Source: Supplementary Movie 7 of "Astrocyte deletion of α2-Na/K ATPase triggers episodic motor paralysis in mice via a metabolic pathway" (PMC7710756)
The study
The authors delete α2-Na/K ATPase in astrocytes of mice (mGFAP-Cre, floxed gene) and study behaviour, brain activity and metabolism. Mutations of this pump cause familial hemiplegic migraine in people.

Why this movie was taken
It is one of a set of recordings of unstimulated cortical activity in conditional knockout mice, awake and head-fixed, imaged through a clear window over the intact skull in 90 min sessions between P27 and P62. The dorsal cortex of both hemispheres is shown. Left panel (Tot. Hgb): change in total hemoglobin, from reflected light, in µM. Right panel (Neur. Ca): neuronal calcium from Thy1-GCaMP6f, in ΔF/F, corrected for blood signal. Red is above zero, blue below, white near zero. Data were mean-normalized, smoothed and had the global signal removed, so colours are relative. Playback is 10x real time; no clock or scale bar is printed.

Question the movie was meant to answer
Do total hemoglobin and neuronal calcium change across the cortex without stimulation, and if so where, in which direction, and how do the two signals relate in time?

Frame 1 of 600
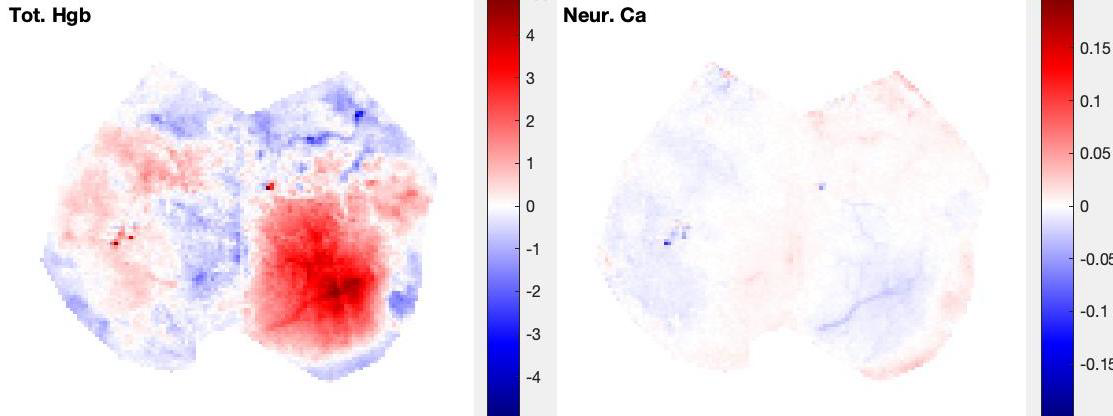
This is the dorsal cortex of an awake mouse, where excitatory neurons, astrocytes and blood vessels work as one unit. Firing neurons release K+ and glutamate. Astrocytes clear both, with α2-Na/K ATPase importing K+ and maintaining the Na+ gradient that drives glutamate uptake. Active neurons and astrocytes also signal to arterioles, so in healthy cortex a local calcium rise is usually followed about a second later by more blood, often in matching areas of both hemispheres. In this mouse the astrocytes lack α2, so K+ and glutamate may clear poorly, and the recording asks whether activity and blood volume then shift without a stimulus.

The cortex is already lopsided. The posterior part of one hemisphere holds a broad excess of total hemoglobin, above 4 µM at its core, while the mirror region is near or slightly below zero. Thy1-GCaMP6f shows no matching neuronal activation: calcium there is slightly below zero, most clearly along a branching vessel, where imperfect blood correction probably contributes. The vessels there are thus probably dilated and engorged without concurrent neuronal excitation. This could be the vascular tail of earlier activity or a local vascular change; one frame cannot decide, and both signals are relative to the mean.

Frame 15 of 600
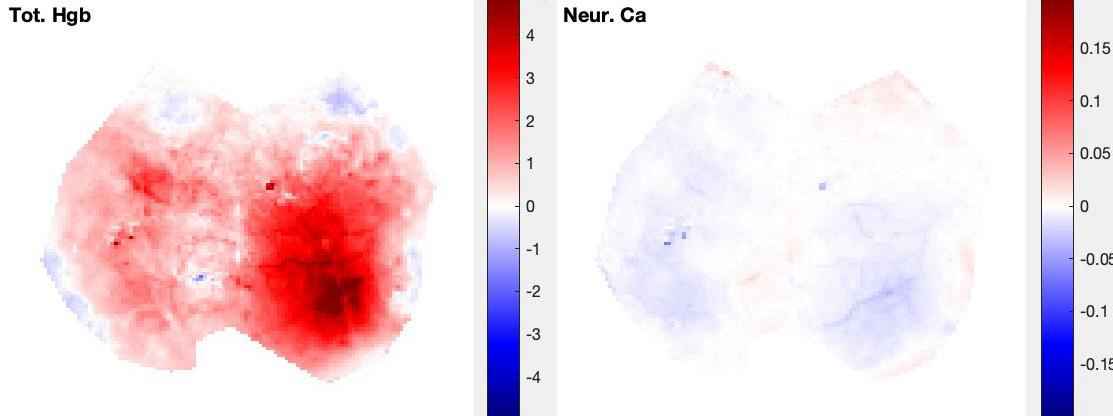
The blood vessels of both hemispheres are swinging in volume together, on top of a lasting one-sided engorgement. Total hemoglobin falls across much of the cortex, recovers, dips again and finally rises almost everywhere, so the current high is one phase of a fluctuation rather than a spreading wave. Arousal, movement or spontaneous arteriolar vasomotion could drive such shared swings.

The engorged posterior region stays above its mirror region throughout, shrinking to about 2 µM in the dips and now exceeding 4 µM. That persistence makes the brief tail of one earlier activation less likely and favours sustained local dilation or slowly changing neural or glial activity.

Neuronal calcium moves weakly in the opposite direction: slightly raised when hemoglobin is low, slightly below zero now. Small calcium rises preceding blood refilling would fit neurovascular coupling, but incomplete blood correction could produce the same inverse pattern, especially along the vessel. No strong neuronal activation accompanies the engorgement, and astrocyte K+ handling cannot be seen here.

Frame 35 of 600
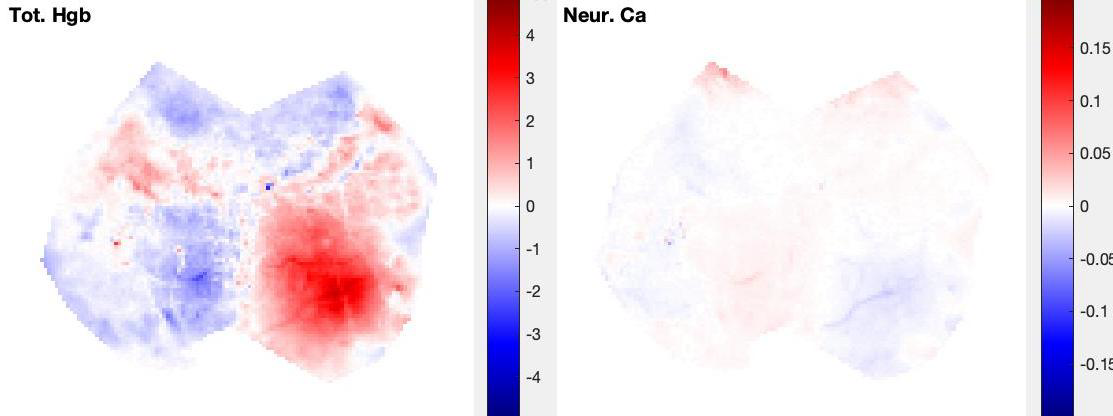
The one-sided engorgement outlasts another swing of the shared blood rhythm, which suggests two separate vascular processes. The vessels of both hemispheres hold their raised volume with small fluctuations, then lose blood quickly at the end, when frontal cortex and the posterior cortex opposite the engorgement fall below zero. The engorged region also drops, but its core stays near 3 µM. The opposite medial posterior cortex had already begun to dip locally, and that deficit now broadens to about −1 µM, with the deepest spots near −1.6, so the two sides remain about 4 µM apart. A shared drive such as arousal or vasomotion probably sets the swing, while something local keeps the engorged vessels dilated.

Neurons offer no excitatory explanation: GCaMP stays slightly low throughout the engorged region and turns faintly positive where blood has drained. Calcium and hemoglobin change at the same time, without a visible calcium lead. That favours residual blood absorption over ordinary neurovascular coupling, although mild neuronal suppression remains possible.

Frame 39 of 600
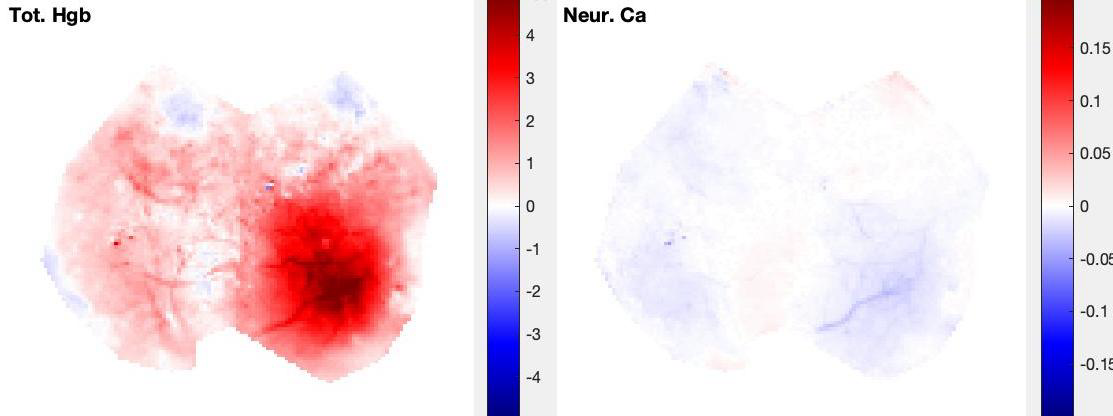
The vessels of both hemispheres refill together, and the engorged posterior region rides this swing on top of its own lasting excess. Opposite medial posterior cortex climbs from about −1 µM to just under 1 µM, while the engorged core rises from about 3 µM to the top of the scale. Both then start to ebb. Because the engorged vessels gain blood along with the rest, they were probably not already maximally dilated. Individual surface vessels now stand out within the region, which supports true vascular filling. Most frontal cortex fills in step with posterior cortex; the frontal pole on the engorged side is the exception, staying below zero and gaining only a little.

Neurons show no excitatory surge before or during the refill. GCaMP slips further below zero where blood rises, in sharp vessel-shaped lines, which strengthens the case for residual hemoglobin absorption. Mild neuronal suppression could still contribute to the diffuse decrease between vessels.

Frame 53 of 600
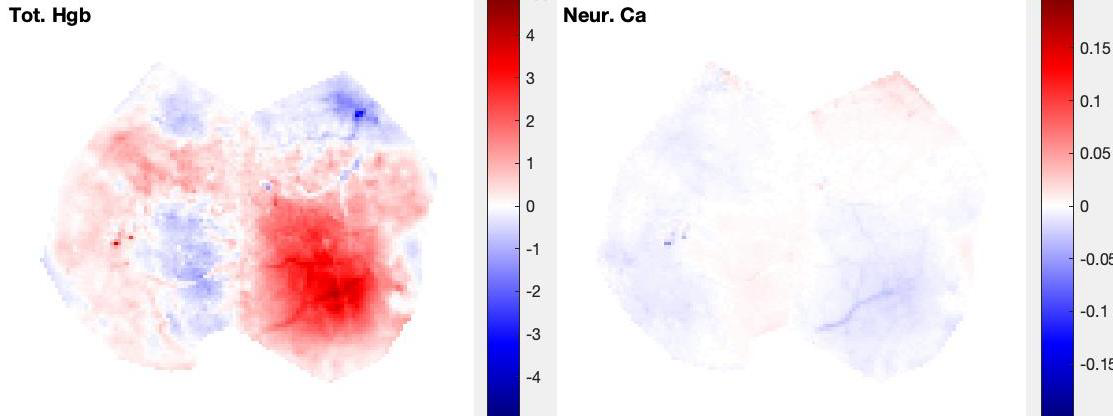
The vessels of both posterior cortices drain slowly and almost in parallel, so the local excess rides down with the shared swing rather than resolving. The engorged core falls from the top of the scale to roughly 3.5 µM. Opposite medial posterior cortex slips from near zero to about −0.5 µM, reaching −1 in places, leaving a side-to-side gap of several µM. That deficit lies medial to the core's mirror point, so it is probably a separate vascular territory constricting, not simply blood diverted from a matching area.

The frontal pole on the engorged side dips, recovers and dips again, ending near −1 µM. It fluctuates faster than the posterior ebb and does not follow it, so its vessels probably have their own drive.

Neurons still give no excitatory trigger. Frontal GCaMP turns faintly positive during the blood dips and fades between them, without a visible lead, as residual absorption would predict. In the opposite medial deficit, calcium was already faintly positive and barely changes as blood falls, so a small neuronal contribution there remains possible.

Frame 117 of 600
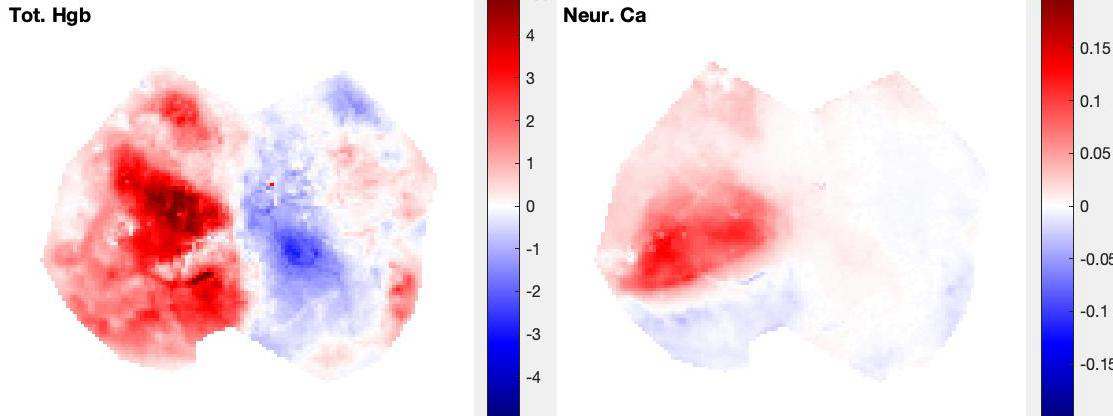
Neurons of one hemisphere are now swept by a slow, self-propagating wave of excitation that stops at the midline. It begins at the frontal pole opposite the earlier engorgement at about frame 84, where GCaMP climbs to 0.11–0.15. The wave then moves backward with a sharp leading edge, lateral side ahead of medial, and passes mid-hemisphere as frontal calcium subsides. This pattern fits cortical spreading depolarization, in which K+ and glutamate released by depolarized cells recruit their neighbours. Loss of astrocytic α2 probably favours it, as reduced α2 does in heterozygous mutant mice [PMC3121757], though neither substance is measured here.

Calcium now clearly leads the filling of local vessels. At the front they lose roughly half a µM or stop gaining, then fill beyond 4 µM in places, peaking about 10 frames behind the edge, which suggests constriction followed by dilation. Posterior cortex ahead of the wave also fills, so not all of the blood change follows local neurons.

The engorgement ended abruptly just before the wave: in frames 78–81 posterior vessels of both hemispheres drained together, the engorged side by almost 5 µM. The other side refilled within a few frames; the engorgement did not return. Arousal, movement or a common vascular constriction could produce this. Whether it helped trigger the wave cannot be told from one event.

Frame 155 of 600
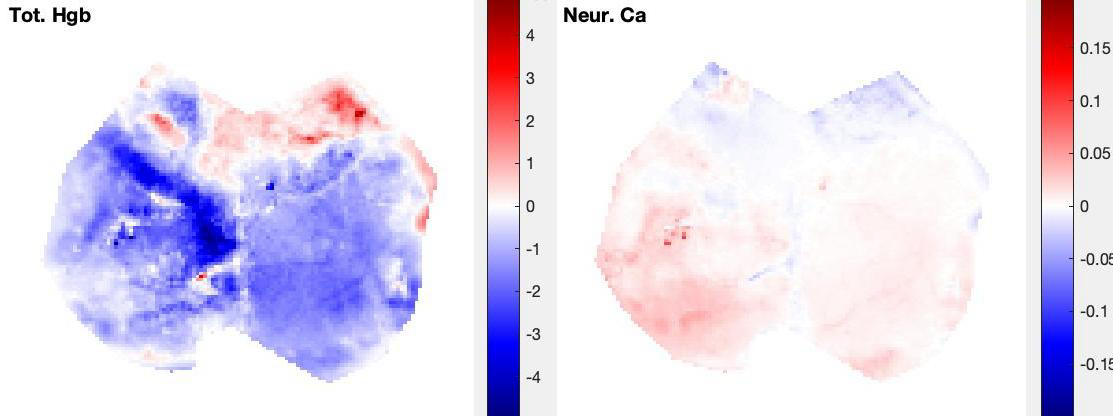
The spreading wave of neuronal excitation runs its course, and the vessels behind it switch from dilation to constriction. GCaMP's leading edge reaches the posterior margin by about frame 133, last near the midline, and stays within one hemisphere. It has needed about 45 frames to cross the exposed hemisphere, and at any one place calcium is above half its peak for only about 20. A narrow band of lost hemoglobin travels back with that edge, strengthening the case for front-locked constriction, probably from K+ depolarizing arteriolar muscle.

The hyperemia behind it shrinks slowly, then collapses across most of the hemisphere between about frames 143 and 158. This is much faster than the wave crossed, so the constriction is not simply a fixed delay after local depolarization. A strip running from lateral frontal cortex to the midline, overlapping the earlier peak, falls to about −3 µM, beyond −4 in patches. In other mice, a sustained fall in hemoglobin follows the dilation [PMC8752088]; this may be its onset. Calcium there is near baseline, so no strong neuronal suppression explains it.

The opposite hemisphere also drops abruptly, so a shared swing contributes, but it partly recovers while the strip deepens.

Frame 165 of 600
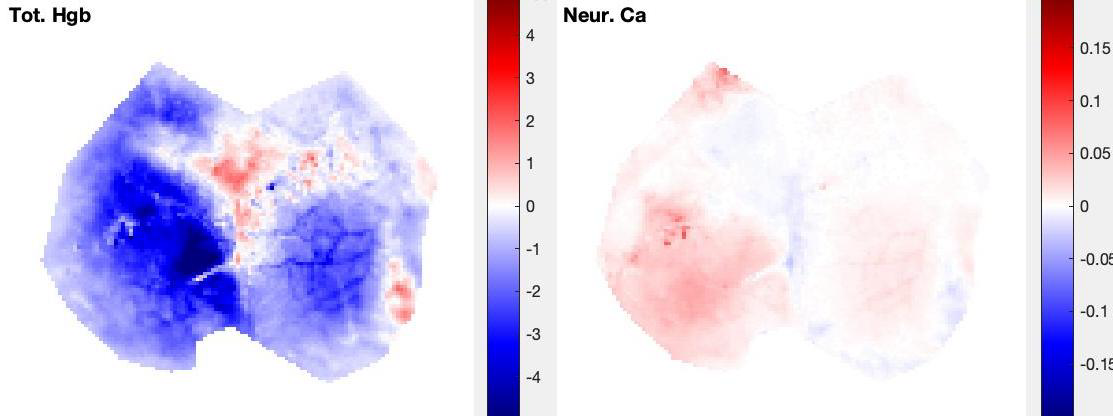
Vessels in the hemisphere the wave crossed are settling into a sustained, spreading constriction, strengthening the case for oligemia after spreading depolarization. The deficit widens from the initial strip into lateral and posterior cortex, and its medial core stays near or beyond −4 µM while much of the surroundings falls to about −2 µM or lower.

Opposite posterior vessels refill gradually to near zero, then drain abruptly to about −2 µM. The affected hemisphere deepens through that refill, so its constriction is local and not just the trough of a shared swing.

Neurons there are not silenced on this readout. GCaMP had come close to baseline through much of the swept mid-hemisphere, but now rises a second time as blood leaves, to 0.03–0.05 laterally and about 0.02 toward the midline. No new front moves across. In most places the rise is about what this cortex showed per µM of blood in the shared swings before the wave, so residual absorption probably accounts for most of it. The medial core rises somewhat more than that, leaving room for a modest real calcium increase. In posterolateral cortex the fading tail of the wave also contributes.

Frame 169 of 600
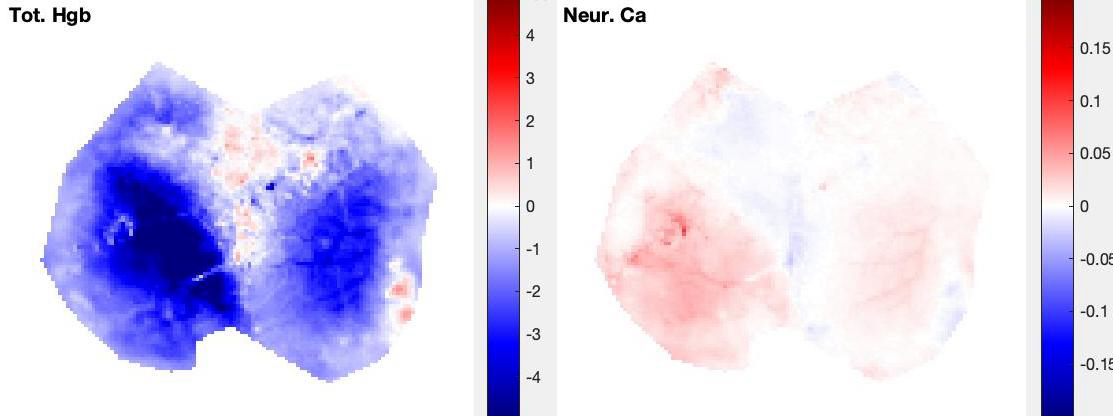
The constriction in the hemisphere the wave crossed is still deepening, now visibly in step with a swing shared by both hemispheres. Blood volume falls on both sides, partly recovers, then falls again. By the end, the zone beyond −4 µM has widened from its medial core across most of the strip toward lateral frontal cortex, while opposite mid-to-posterior cortex drops from about −2 to roughly −3 µM. The affected vessels therefore still ride shared swings, around a lower baseline. The likely picture is lasting arteriolar tone after spreading depolarization, with arousal or vasomotion added on top.

GCaMP behind the wave stays mildly raised, near 0.03–0.05 in lateral cortex, and rises and falls by a few thousandths opposite to each blood swing. The unswept posterior cortex shows the same inverse flicker without having been depolarized. Residual absorption therefore explains the fluctuations on both sides and probably much of the lateral elevation; a fading calcium tail remains likely farther back. No second wave of excitation appears, so neuronal activation does not explain the new bilateral drop.

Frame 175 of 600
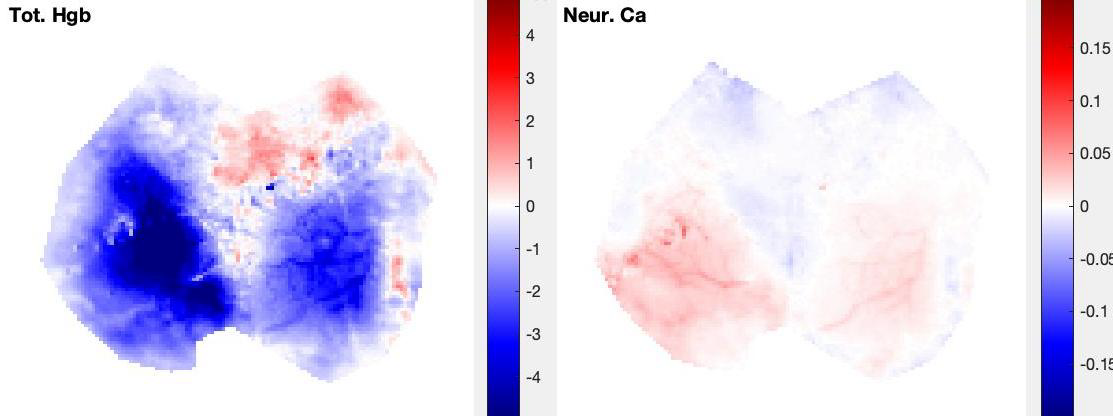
The constriction left by the wave is shifting backward rather than simply holding: vessels at its lateral frontal end begin to regain blood while the deepest loss extends posteriorly. The extreme zone beyond −4 µM retreats from the frontal arm, yet its total area still grows, because medial posterior cortex passes −4 µM. Frontal vessels may be recovering first because the wave reached them first, although the trough moves far more gradually than the wave did. Opposite posterior cortex remains near −2 to −3 µM.

Frontal vessels outside the core fluctuate much faster, emptying and filling almost frame by frame and ending with a gain near the midline and opposite frontal pole. Frontal GCaMP flips in the opposite direction without a visible lead, again favouring residual absorption.

Behind the core GCaMP stays mildly raised, and medially it grows as blood there deepens. The unswept opposite posterior cortex shows a fainter calcium rise where its blood is low. Absorption probably contributes on both sides. That calcium is not highest where blood is lowest does not rule this out, because lateral cortex showed a larger calcium change per µM than medial cortex even before the wave.

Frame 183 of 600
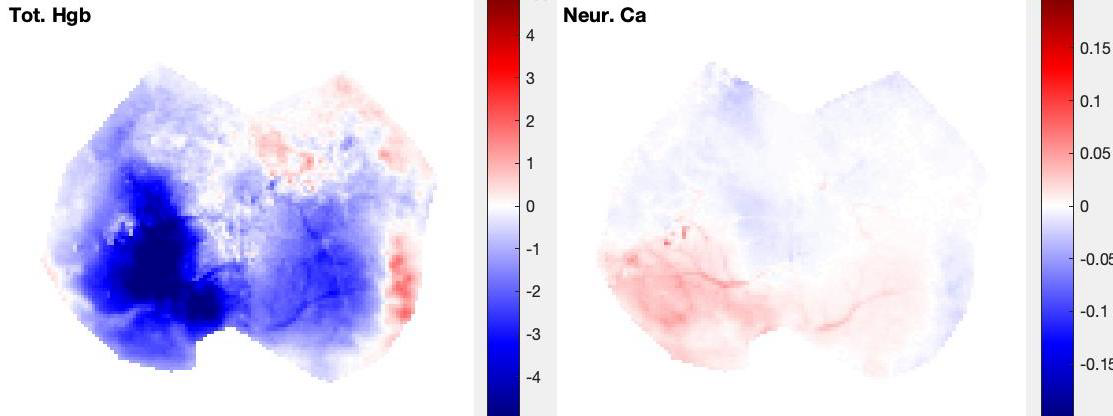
The vessels of the two hemispheres are separating again: the constricted core in the hemisphere the wave crossed holds beyond −4 µM, while opposite posterior cortex dips to between −3 and −4 µM and then refills unevenly to about −2 µM. The core's margins widen and shrink slightly with this swing, but its centre does not recover, as expected of sustained arteriolar tone after spreading depolarization with shared fluctuations on top. The far lateral margin of the opposite hemisphere gains blood to about 2 µM as its frontal pole loses its brief excess, so these territories do not share one simple rhythm.

Neuronal calcium divides in an informative way. In opposite posterior cortex it fades as blood returns, again favouring residual absorption. Behind the wave, its frontal border retreats backward and leaves the core's anterior part near baseline, although blood there stays low. Absorption should not do that, so slow front-to-back calcium recovery, in the order the wave arrived, regains support.

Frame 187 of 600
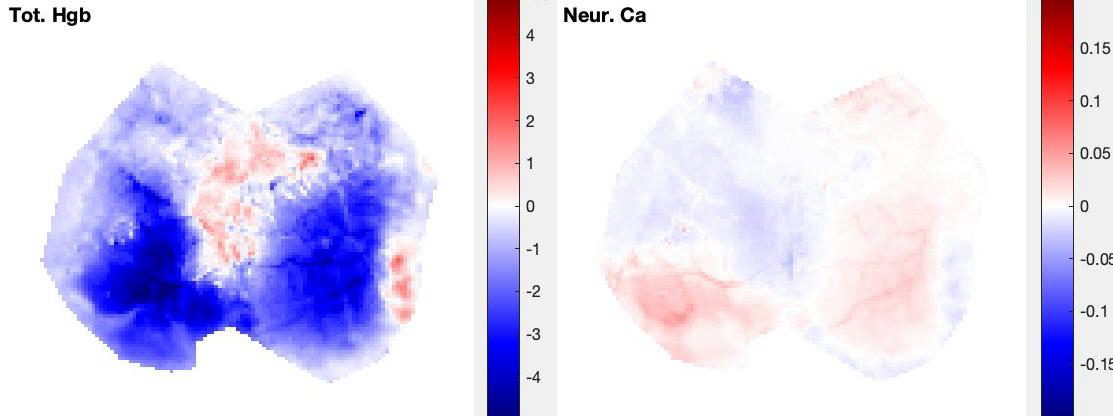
The constricted core left by the wave begins to ease, in an abrupt step, while vessels outside it redistribute blood quickly. Within about two frames the zone beyond −4 µM shrinks to patches and its anterior and medial part regains 1–2 µM; most of the remaining core lies between −3 and −4 µM. Vessels along the midline fill to about 2 µM, then partly ebb, as the opposite frontal pole empties. Opposite posterior cortex refills to roughly −2 µM, then drops abruptly to between −3 and −4 µM while the core loses only about half a µM. Cortex the wave never crossed can therefore briefly be nearly as blood-poor; what marks the wave's path so far is persistence more than depth. A burst of arousal or movement could drive these fast shifts, with midline veins possibly contributing.

Neurons show no new wave. GCaMP rises faintly at the opposite frontal pole and posterior cortex as each loses blood, without a visible lead, as residual absorption would predict. Behind the wave the mild elevation has withdrawn to posterolateral cortex, where it dims and brightens with the same inverse swings. Part of it is therefore absorption, but blood alone would not move its border backward, so a slowly clearing calcium tail remains plausible.

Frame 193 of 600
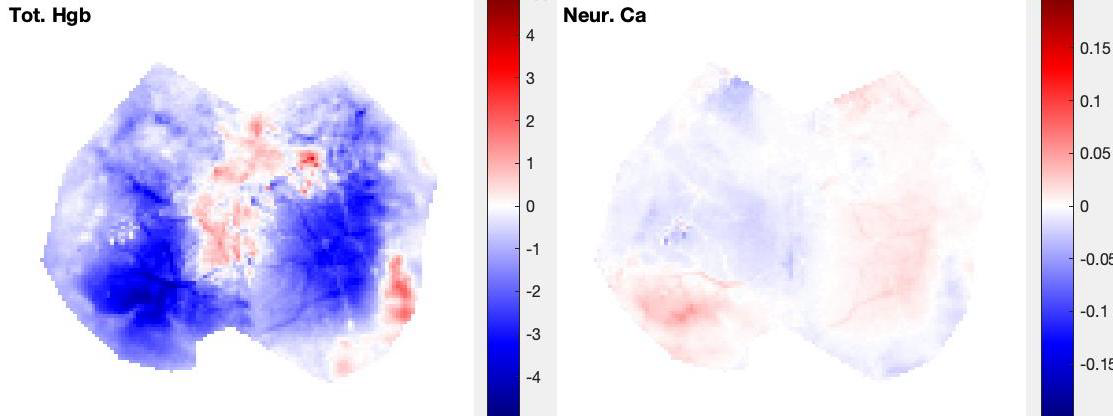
The vessels in the wave's path are slowly relaxing, with the deepest constriction shrinking toward posterior-lateral cortex. After a brief drop near the midline and in opposite posterior cortex, blood returns on both sides. The affected core's medial arm eases to roughly −2 µM and its anterior part lightens, leaving the strongest deficit, near −3 to −4 µM, farther back. This roughly follows the wave's order of arrival, so earlier-hit arterioles may be recovering first, although the shared upswing contributes. Opposite posterior cortex refills mainly medially, to about −1 µM, while its lateral part stays near −3 µM, so separate vascular territories probably set the pace.

Neurons behind the wave keep their calcium elevation laterally, near 0.03–0.04, but it fades toward the midline as blood returns; residual absorption and a continuing recovery both fit. Farther forward, GCaMP has fallen to about −0.02 in tissue where blood is still at or below zero. Absorption should push it the other way, so mild post-wave neuronal suppression is plausible, with a slow baseline drift as an alternative.

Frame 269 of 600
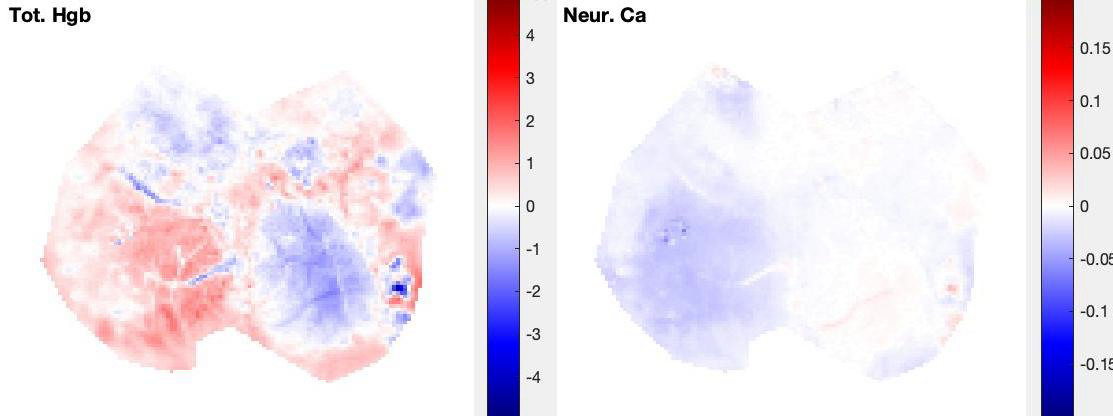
The vessels in the wave's path emerge from constriction, while neurons there settle into a mild, one-sided calcium deficit. Medial posterior cortex crosses zero at about frame 215 and lateral cortex near 255, ending near 1 and 0.3 µM; swept frontal cortex stays below zero, under its level before the wave. The posterior constriction has thus lasted roughly 65–105 frames, about one to two minutes if this movie shares the one-frame-per-second clock of a companion recording. That is much shorter than the half hour or more reported after spreading depolarization in other mice [PMC8752088]. A large surface vessel stays blood-poor as surrounding tissue fills, so small vessels may refill first. In the unswept hemisphere, posterior blood falls again to about −4 µM near frame 200, recovers by about 215, then stalls near −1 to −2 µM with brief drops. The lasting deficit is now there, so persistence does not mark the wave's path either.

The last posterior calcium elevation behind the wave disappears by about frame 206, completing the front-to-back recovery. GCaMP then sits near −0.02 across mid-to-posterior cortex and changes little as blood crosses zero. Absorption alone would have tracked the refill, so post-wave neuronal suppression gains support, although slow baseline drift could look the same. Vessel-shaped calcium lines still suggest residual absorption.

